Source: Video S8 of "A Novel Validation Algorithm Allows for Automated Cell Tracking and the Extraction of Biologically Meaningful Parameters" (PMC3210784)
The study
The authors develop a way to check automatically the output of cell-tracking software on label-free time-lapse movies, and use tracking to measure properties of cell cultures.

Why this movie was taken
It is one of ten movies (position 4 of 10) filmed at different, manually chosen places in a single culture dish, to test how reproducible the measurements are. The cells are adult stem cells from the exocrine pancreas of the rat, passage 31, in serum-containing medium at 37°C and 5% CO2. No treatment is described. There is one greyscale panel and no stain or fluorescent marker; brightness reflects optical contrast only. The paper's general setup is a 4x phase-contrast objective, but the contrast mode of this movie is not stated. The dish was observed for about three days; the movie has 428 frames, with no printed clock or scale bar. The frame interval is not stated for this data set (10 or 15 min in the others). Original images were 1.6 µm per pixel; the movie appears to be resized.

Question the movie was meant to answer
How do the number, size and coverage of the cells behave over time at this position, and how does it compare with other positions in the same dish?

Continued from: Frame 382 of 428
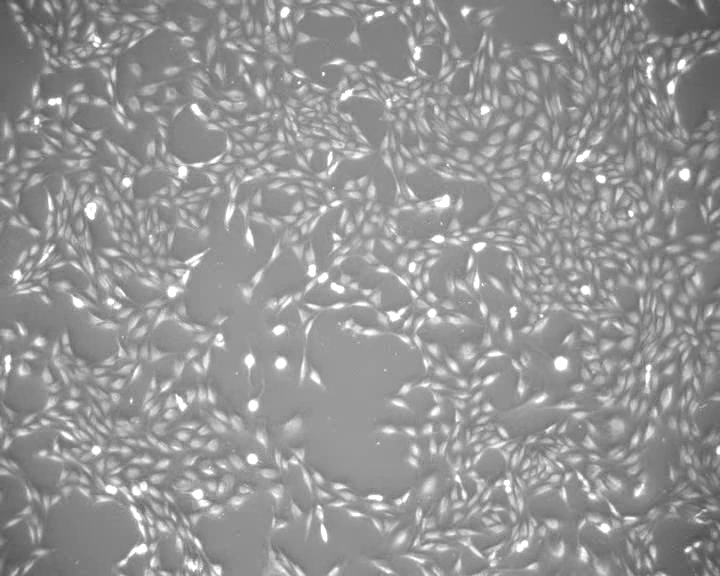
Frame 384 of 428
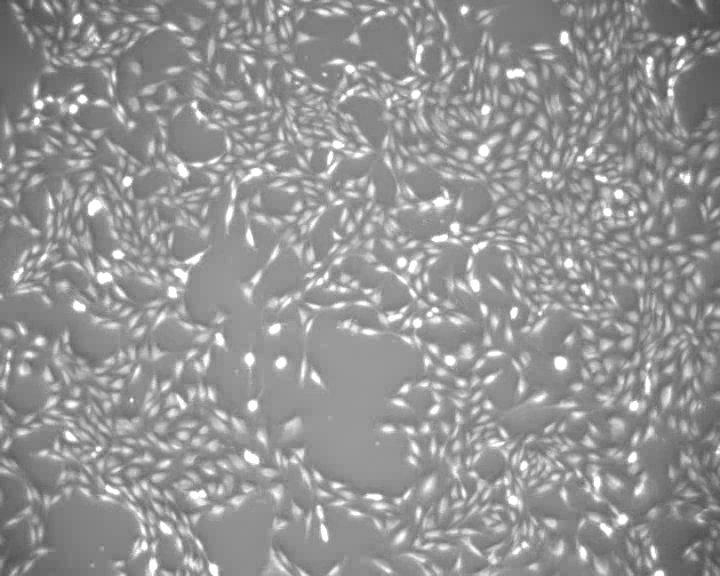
The mitoses are turning over so fast that two frames carry individual cells through much of division. Below the middle of the culture, three bright bodies on the rim have flattened into dimmer, elongated cells as they rebuild adhesions. In the lower-left colony, a sphere lengthened into two lobes and then became two small, fading bodies. The bright cell on the upper-left round gap stretched along the rim and thinned, so its daughters probably respread along that edge.

Division also continues inside the dense right-hand sheet. Neighbouring spheres there became lobed or paired, while new ones rounded nearby. Toward the top, a spread cell rounded in one frame and was lobed in the next, though neighbours rounding together could look similar. Several cells around a small upper-left gap are now round together, again suggesting a related, partly synchronous family.

The long-lived bright bodies beside the central space and to its right remain undivided. The open gaps are essentially unchanged, and over so few frames neither cell number nor coverage changes measurably; the divisions seen here will count only as they accumulate.

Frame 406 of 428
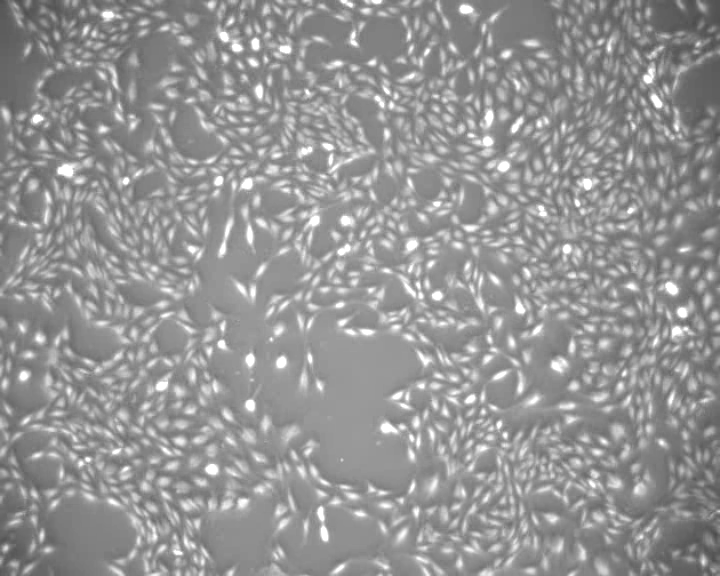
The culture is still expanding by division, to roughly 1,400 cells, and the dense right-hand sheet keeps cycling. About fifteen frames in, at least four neighbouring cells there rounded together; most had resolved within three to seven frames, while others rounded along the right edge. Successive generations pack into the same area as smaller cells, so crowding has not visibly arrested division. The round family at the small upper-left gap has also respread, leaving a denser rim.

Cells are encroaching on the upper-left arm of the central space, but its main part remains open, so coverage again rises more slowly than number.

The large, long-lived bright body to the right has become dimmer and lobed, again over several frames rather than at once. It is probably the domed centre of a large, flat cell changing shape, although blebbing during death would look similar. The two bodies beside the space remain undivided, as does a small round body within the dense sheet, which is probably dying or loosely attached.

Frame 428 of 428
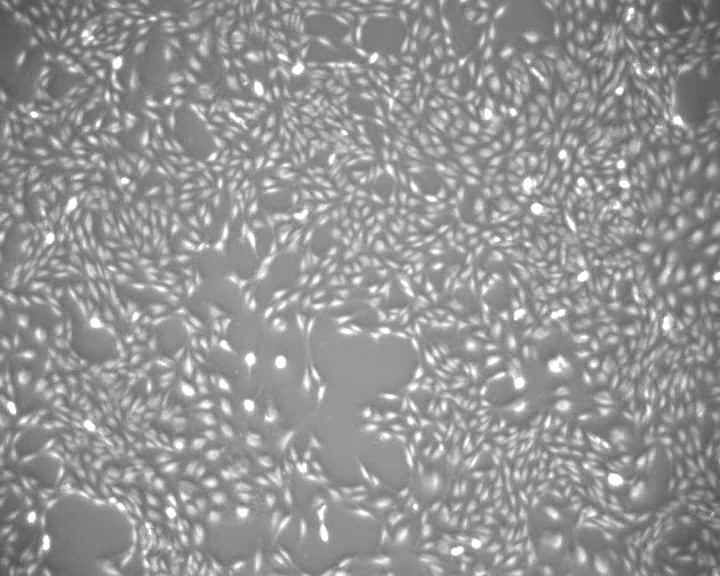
The culture ends still proliferating, at roughly 1,500 cells. If frames are 10 min apart, which fits about three days, the nearly nineteen-fold rise since the start implies doubling about every 17 hours on average. Growth per cell has slowed, though: number now doubles in about 22 hours against about 15 in the middle of the movie, and a smaller share of cells is round at any time. Crowding may be lengthening the cycle; missed cells in dense areas and edge traffic make this approximate.

In the dense right-hand sheet, several cells in a row rounded and exposed a small bare patch, which had largely closed within about seven frames as they respread. Six or so new spheres have since appeared above them, probably the next mitoses. Packing therefore slows division at most, without stopping it.

Small gaps among the upper colonies have narrowed or filled, and cells have advanced into the central space's upper-left arm. Its main part and the large lower-left gap stay open, perhaps held by aligned rim cells.

The large lobed body to the right stays lobed and undivided, and those beside the space are unchanged, fitting large, flat, non-cycling cells or, less likely, dying ones. Losses look minor.

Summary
Serum-fed rat pancreatic stem cells turned a sparse scatter into a nearly continuous monolayer through repeated division, respreading and short-range crawling. Times assume 10 min per frame, which makes 428 frames about three days. About 80 compact spindles rose only to about 100 by frame 56 (9 h), then to about 190 by frame 142 (24 h). Each mitotic cell rounded, split and usually respread within about 5–17 frames (1–3 h), in one clear case with a daughter respreading along the remnant of its mother's process. Sisters often stayed close, so families became patches and chains, and these linked into a mesh by frame 246 (41 h; about 460 cells). Daughters then filled many of the mesh's gaps, and by frame 380 (63 h; about 1,200 cells) the right side was a largely continuous sheet. Division continued there to the end (71 h), so contact did not stop cycling, although growth per cell slowed late. Losses looked minor: a few loose or round bodies never respread, and some drifted. Some rounded gaps stayed open throughout.

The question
Number rose nearly nineteen-fold, from about 80 (frame 1) to about 1,500 (frame 428), with perhaps 10–15% uncertainty in dense areas. Doubling took about 125 frames (21 h) at first, about 90 (15 h) between frames 106 and 300, and about 130–140 (22 h) over the last 90. The share of rounded cells also fell late, so growth was slowing without a plateau. Coverage rose from a few percent to roughly three-quarters or more, depending on how thin edges are counted, and lagged number modestly in the last 50 frames. Mean covered area per cell therefore changed little, declining by perhaps a tenth to a sixth, although local shape varied from flat colony cells to small, packed ones. Three other positions counted the same way grew by a similar factor (about fourteen- to eighteen-fold). Two nearly overlay this curve, while the third began and ended with about a third fewer cells; seeding density thus varied more between places than growth did. The late slowing in rounded cells appears at both of the other positions where it was examined. Edge traffic, debris and the unstated interval limit precision.

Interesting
1. Neighbouring family members often rounded together (frames 108, 224, 246). Sisters may inherit similar cycle lengths, or neighbours may influence one another. The clustering is fairly certain, the cause is not. Lineage tracking, comparing sisters with unrelated neighbours at equal distance, would separate these.

2. The central and lower-left gaps kept smooth, cell-lined rims while number climbed (frames 380, 428). Tension along aligned cells may oppose advance, the surface may be poorly adhesive, or very thin cells may be hidden there, as probably happens along the left side of the central space. Confidence in any one cause is low. Laser-cutting a rim, inhibiting myosin, and staining for matrix and membrane would test them.

3. Three cells beside the central space, including the two that look like persistent spheres, stayed undivided from about frame 212 to the end (about 36 h), two average doublings of the culture. Their bright bodies carry thin skirts and radiating threads and changed brightness over time, so they are probably large, flat, non-cycling cells with domed centres, perhaps senescent or polyploid, rather than cells arrested in mitosis. I am fairly sure they are not in normal mitosis, less sure of the rest. A membrane stain, DNA content, EdU, phospho-histone H3 and a senescence or viability marker would distinguish them.

